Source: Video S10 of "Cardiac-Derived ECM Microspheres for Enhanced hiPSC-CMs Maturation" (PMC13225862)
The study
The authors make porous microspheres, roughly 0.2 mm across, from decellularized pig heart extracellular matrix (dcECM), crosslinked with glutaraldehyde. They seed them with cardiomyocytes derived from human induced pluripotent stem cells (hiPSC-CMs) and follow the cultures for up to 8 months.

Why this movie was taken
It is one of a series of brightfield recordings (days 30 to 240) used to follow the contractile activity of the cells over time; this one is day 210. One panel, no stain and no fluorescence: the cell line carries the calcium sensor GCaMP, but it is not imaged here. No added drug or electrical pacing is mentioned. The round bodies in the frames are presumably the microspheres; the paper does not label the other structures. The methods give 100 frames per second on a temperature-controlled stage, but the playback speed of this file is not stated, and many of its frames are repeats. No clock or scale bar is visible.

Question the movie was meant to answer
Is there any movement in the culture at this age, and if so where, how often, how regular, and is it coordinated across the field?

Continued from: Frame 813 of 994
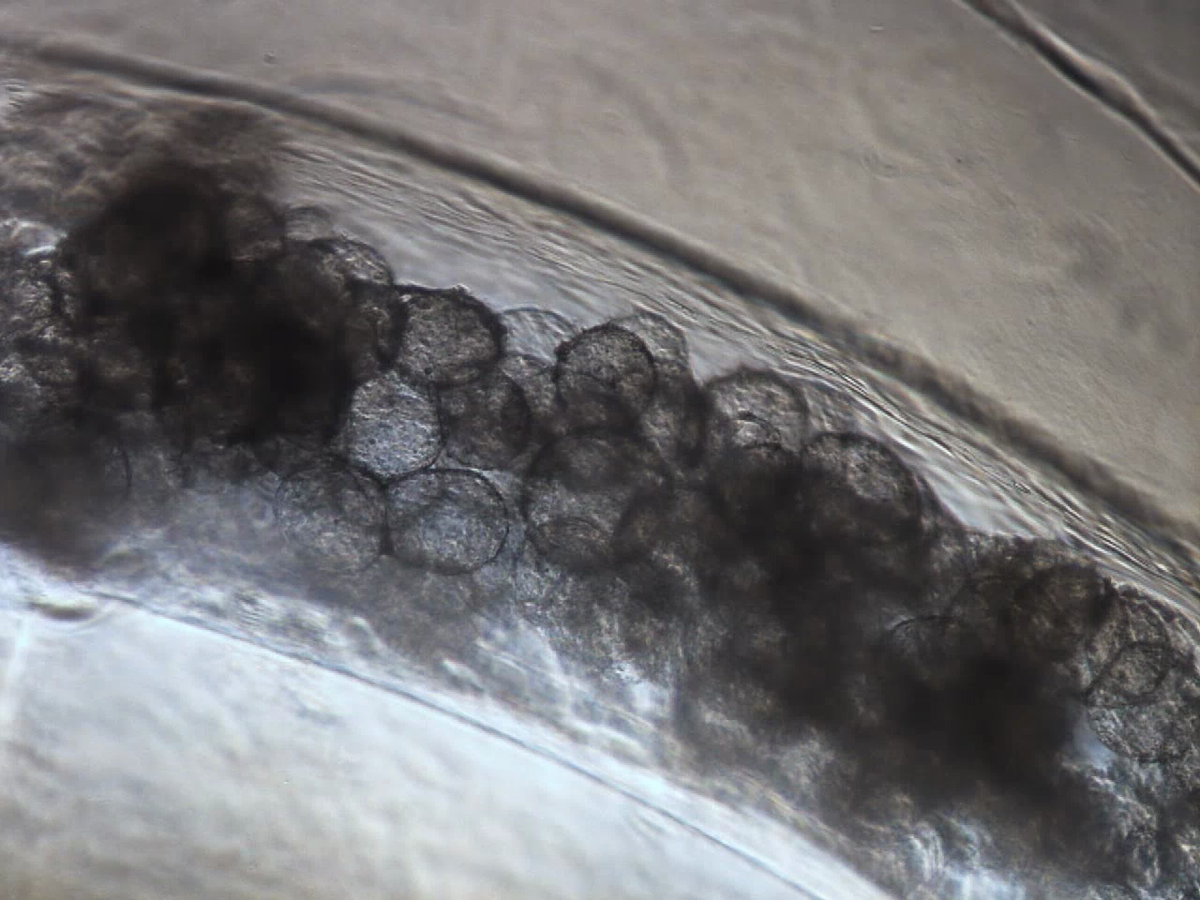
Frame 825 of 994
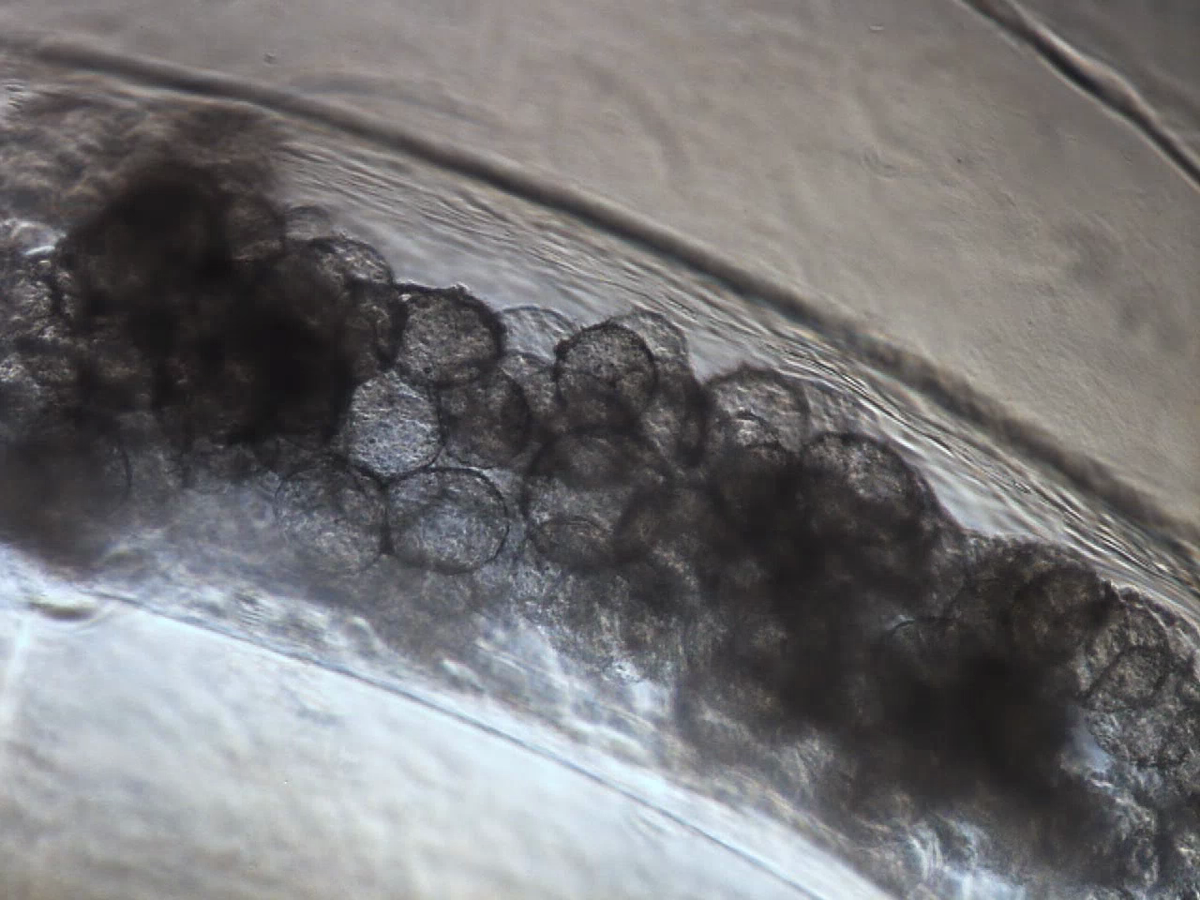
The tissue starts its third contraction. At frame 817 the spheres at the strip's right end, beyond the right-hand dense mass, jump toward the concave side by about four hundredths of a diameter. The middle spheres swing toward the convex side by one or two hundredths, and those beside the far-left mass move by less than a hundredth. The picture then holds this stage through frame 825, and the streaked margin is still.

This is the same opening seen in the two earlier beats: the right end leads, with the middle deflected sideways before it is drawn along the strip. Cardiomyocytes near or beyond the right end have therefore probably reached threshold again, and force is only beginning to build against the crosslinked spheres.

The onset falls within the window that a regular rhythm predicted, about 280 frames after the previous one, given a timing resolution of about 12 frames. The growing pull has not yet reached the left of the strip, so whether other clusters fire with it or are simply dragged cannot be judged here.

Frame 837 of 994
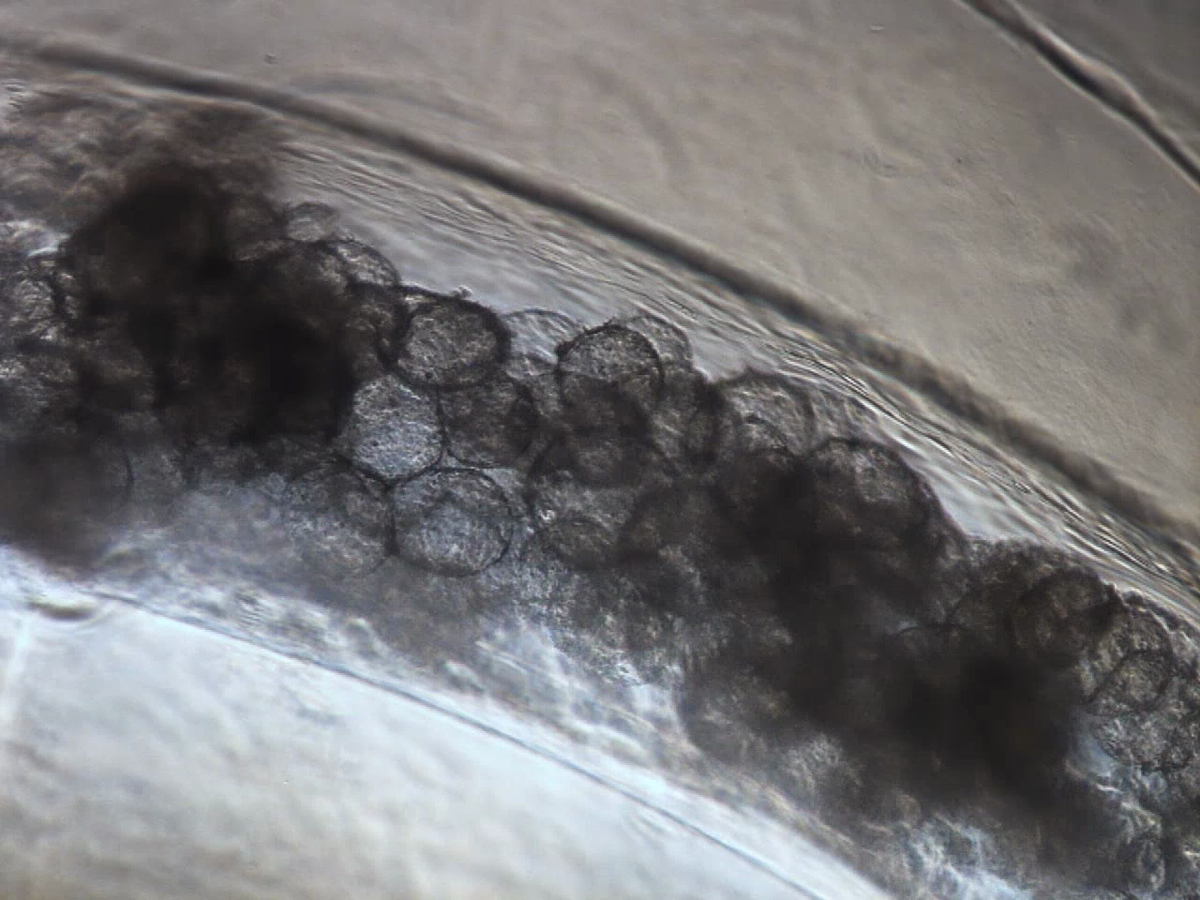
The tissue reaches the peak of its third contraction. At frame 829 microspheres on the left flank of the right-hand dense mass and at the right end stand about eight hundredths of a diameter from rest, toward the strip's right end. Middle spheres have moved about half a tenth, spheres beside the far-left mass about three hundredths, and the far-left mass one or two hundredths. They hold there through frame 837, while the convex margin stays fixed, so stage drift is excluded. Overlapping central spheres also change contrast, suggesting slight tilting under load.

The two onset-to-onset intervals are now similar, each about 290 frames, supporting regular though slow pacemaking rather than random firing. Three beats cannot establish long-term rhythm, and no rate follows without the playback speed. Direction, sequence and peak size match the earlier beats, suggesting that the same cardiomyocytes are re-excited and pull with the same force on the same elastic load.

The displacement dwindles toward the left, so that part of the strip is stretched, which favours passive pulling through matrix; electrical coupling remains unproven.

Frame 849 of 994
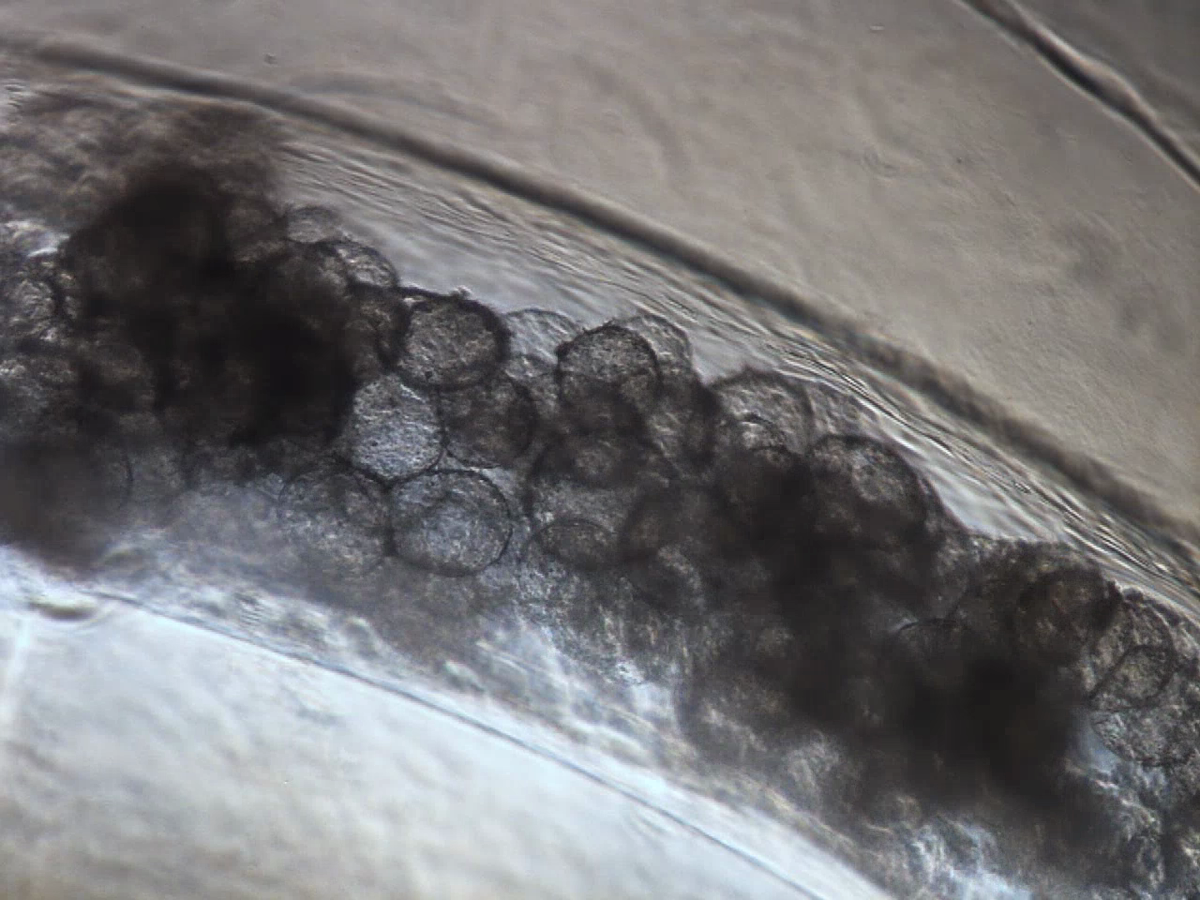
The tissue begins to relax from its third contraction. At frame 841 microspheres on the left flank of the right-hand dense mass and at the right end move back, away from that end, by two or three hundredths of a sphere diameter, about a third of the inward shift, and hold through frame 849. Spheres beside the far-left mass return only slightly, and the far-left mass is still edging in the direction of the pull. The convex margin stays fixed, so whole-field drift is excluded.

Recoil starts within about 24 frames of onset, broadly as after the earlier beats, so the cells' release of force looks repeatable as well as their firing. Calcium is probably being cleared and cross-bridges detaching while stretched matrix pulls the spheres back.

The right end contracts first and relaxes first, and the far-left mass lags on both strokes. Load passing through viscoelastic matrix would produce this, as would late excitation of weaker cells there, so electrical coupling remains untested. If this beat follows the others, recovery should continue until about frame 890.

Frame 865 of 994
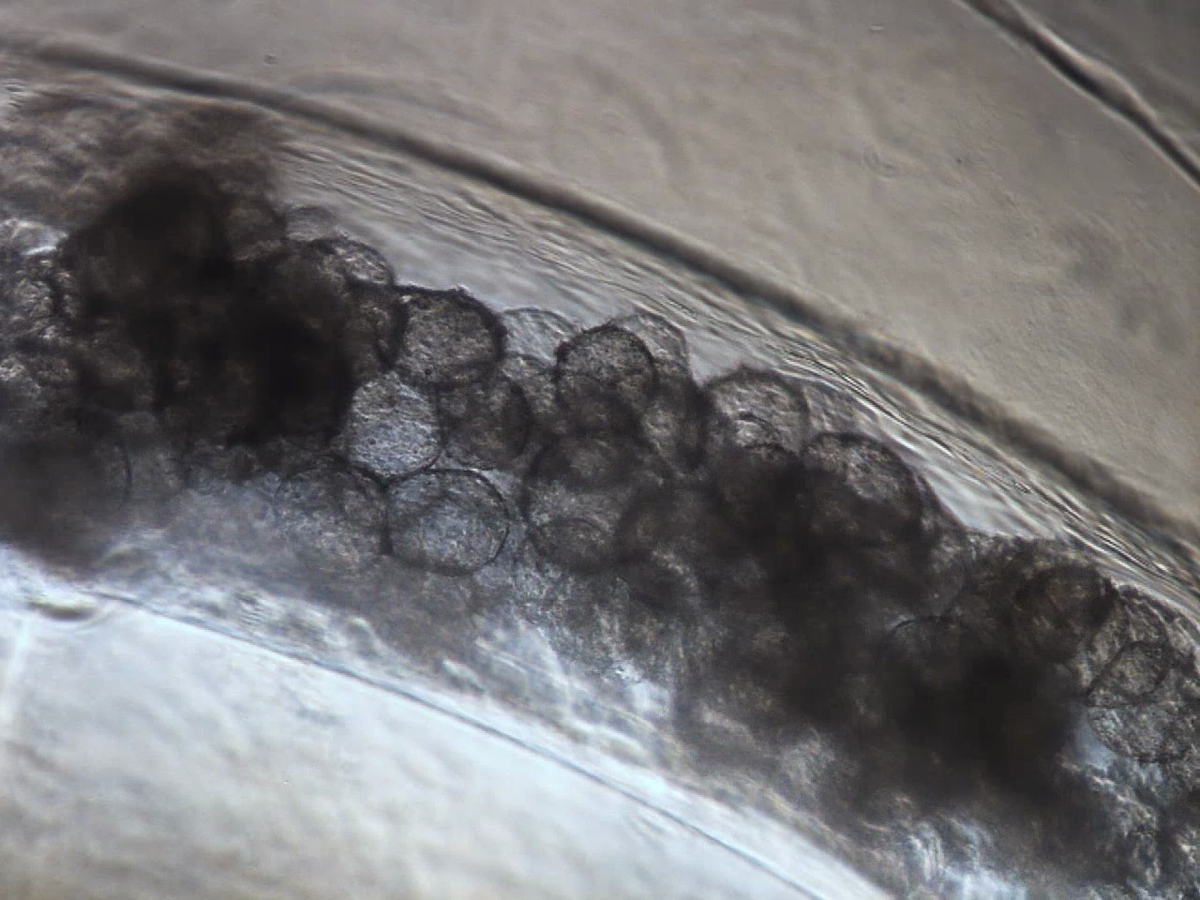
The tissue relaxes almost completely from its third contraction, and recovery now spreads along the whole strip. In two similar strokes, at frames 853 and 865, microspheres from the middle of the strip to beyond the right-hand dense mass move back, away from the right end, by about half a tenth of a sphere diameter in all. They finish within a hundredth of a diameter of rest. Spheres beside the far-left mass and the mass itself return as well, over a shorter distance. The convex margin stays fixed, so whole-field drift is excluded.

Cross-bridges are probably detaching as calcium is cleared, and the stretched matrix pulls the spheres home.

Spheres on both flanks of the right-hand mass again return the same way, as after the second beat, so the main pull probably lies near or beyond the right end. The left-hand spheres, which lagged at frame 849, now join, which fits load released through viscoelastic matrix; a delay this small says nothing secure about electrical spread.

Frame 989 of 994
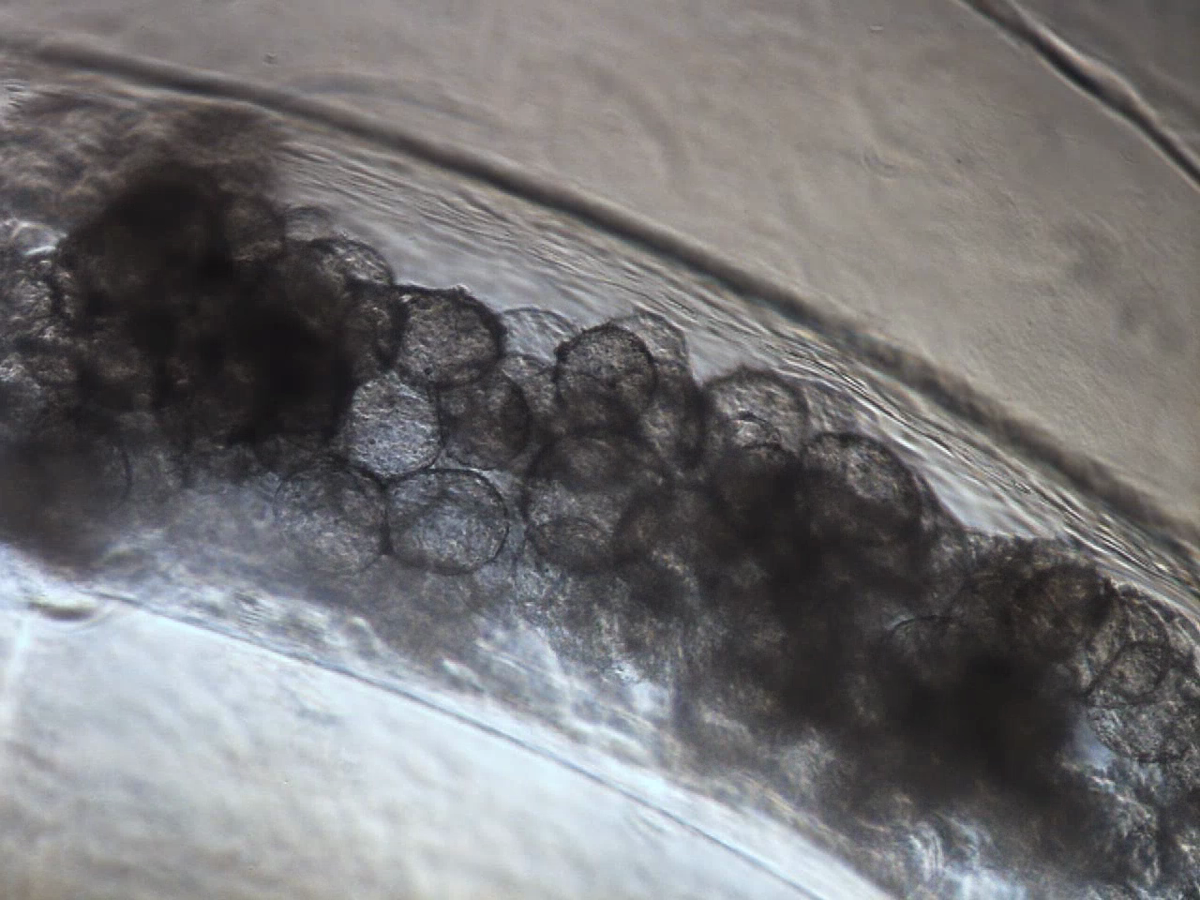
The tissue has finished its third contraction and rests in diastole, with no fourth beat. A last recoil of well under a hundredth of a diameter is over by about frame 890, and microspheres along the strip then keep their contacts and outlines to frame 989. Recovery was thus complete roughly 50 to 70 frames after onset, as after the earlier beats.

Calcium is probably low and cross-bridges detached, with the matrix back at its resting length. At the earlier spacing, the next onset would fall near frame 1110, beyond the recording, so this pause neither supports nor weakens regularity.

At day 210, then, some cardiomyocytes evidently still excite themselves, shorten and relax without any mentioned pacing: three nearly identical beats at two similar intervals, each starting at the strip's right end and then drawing most of the strip toward it. That shows mechanical continuity; synchronous firing, electrical coupling and the exact source of the pull remain unresolved.

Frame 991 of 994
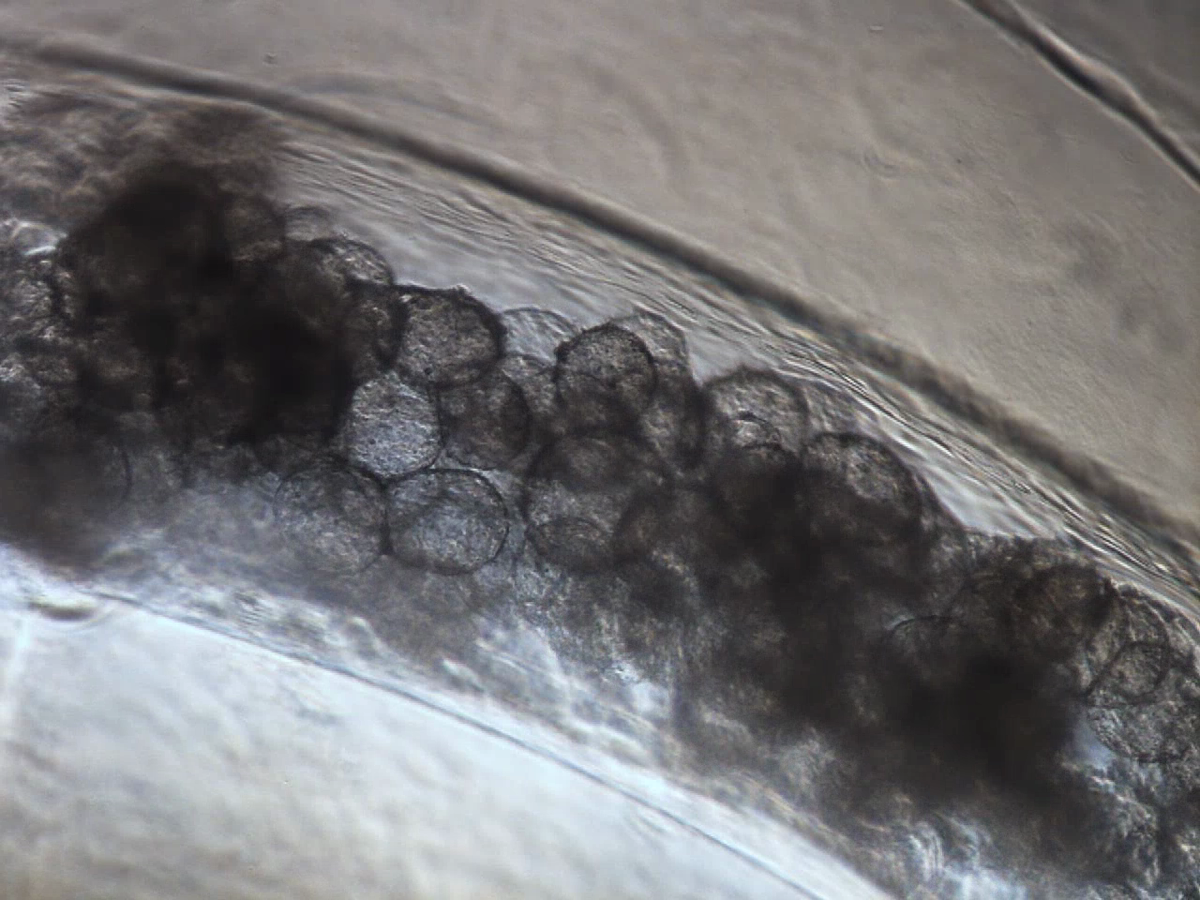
The tissue stays in diastole, with no resolvable movement between frames 989 and 991. Microspheres beside the far-left mass keep their outlines and shared contacts, and the spheres farther along the strip and the streaked convex margin also hold still.

Two frames add almost nothing, particularly in a file with many repeated images, but the end of the movie shows no new contraction starting. That fits cardiomyocytes waiting between slow spontaneous beats, since at the earlier spacing of about 290 frames the next onset would fall well after the recording stops. The conclusion is unchanged: at day 210 some cells still contract and relax repeatedly and pull on many linked spheres, while long-term regularity, the true rate and electrical coupling across the strip remain unknown.

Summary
Spontaneously excited cardiomyocytes appear to pull on linked microspheres, presumably the dcECM carriers, which serve as passive force markers. Cells, voltage and calcium are not resolved here. In cardiomyocytes generally, depolarization raises calcium and the sarcomeres shorten. Calcium removal then relaxes them, and the stretched matrix probably helps restore resting length.

The tissue was quiet at first, then contracted three times, with onsets at about frames 235, 535 and 817 and greatest displacement at about 259, 549 and 829. Each beat began at the strip's right end, where spheres jumped toward the concave side while the middle spheres swung toward the convex side; most of the strip was then drawn toward the right end. At the peak, spheres around and beyond the right-hand dense mass stood about eight hundredths of a diameter from rest (roughly 15 µm if the spheres are 0.2 mm), spheres beside the far-left mass about half as far or less, and the far-left mass about two hundredths, moving last. Recovery was mostly over about 50 frames after onset and complete by about 70. The tissue then rested to frame 991. Peak displacements agreed closely between beats and the spheres returned to their starting arrangement, which argues for elastic, reversible twitches without lasting slippage.

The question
Movement is clearly present: compare frames 521 and 549, then 813 and 829. It spans the field from the far-left mass, weakly, to the right end, while the convex streaks and the smooth concave edge stay still. Three beats came at two similar intervals of about 290 frames, so the rhythm looks slow in file frames and regular within this short record. A true rate cannot be given, because playback speed is unknown and each picture is repeated for about 12 frames, which also limits the timing. The order of movement is the same each time, right end first and far-left mass last, so the field is mechanically coordinated. Whether separate groups of cardiomyocytes fire in sequence, or one group drags the rest, is unresolved.

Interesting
1. The right end leads every beat, and spheres on both flanks of the right-hand mass are drawn the same way. The dominant contracting cells may therefore lie near or beyond that end of the field, with the left part of the strip being towed and stretched. The sequence is secure; the location of the source is moderately so. Wider-field displacement mapping with GCaMP imaging would locate it; cutting the strip would show whether each piece beats alone.

2. The streaked convex margin stays still while nearby spheres move. It may be a stiff or anchored matrix layer, perhaps made by non-muscle cells, that limits sideways motion, or partly a feature of the culture vessel, since similar arcs border the cultures in this study's day 150, 180 and 240 movies. The stillness is secure; the identity is a guess. Imaging an empty vessel, and staining for collagen, vimentin and cardiac troponin, would test it.

3. The far-left mass moves late and relaxes late. Compliant, viscoelastic matrix would delay passive load in this way, but slow spread of excitation to weaker cells would too. The lag is only about one or two picture refreshes, so confidence is modest. Recovery takes about twice as long as shortening, which is ordinary for a cardiac twitch, and its steps come from repeated pictures. Original 100-frame-per-second data with simultaneous GCaMP imaging would separate the explanations: if blebbistatin stops the movement and calcium rises in the far-left mass persist, the cells there are excited rather than merely dragged.

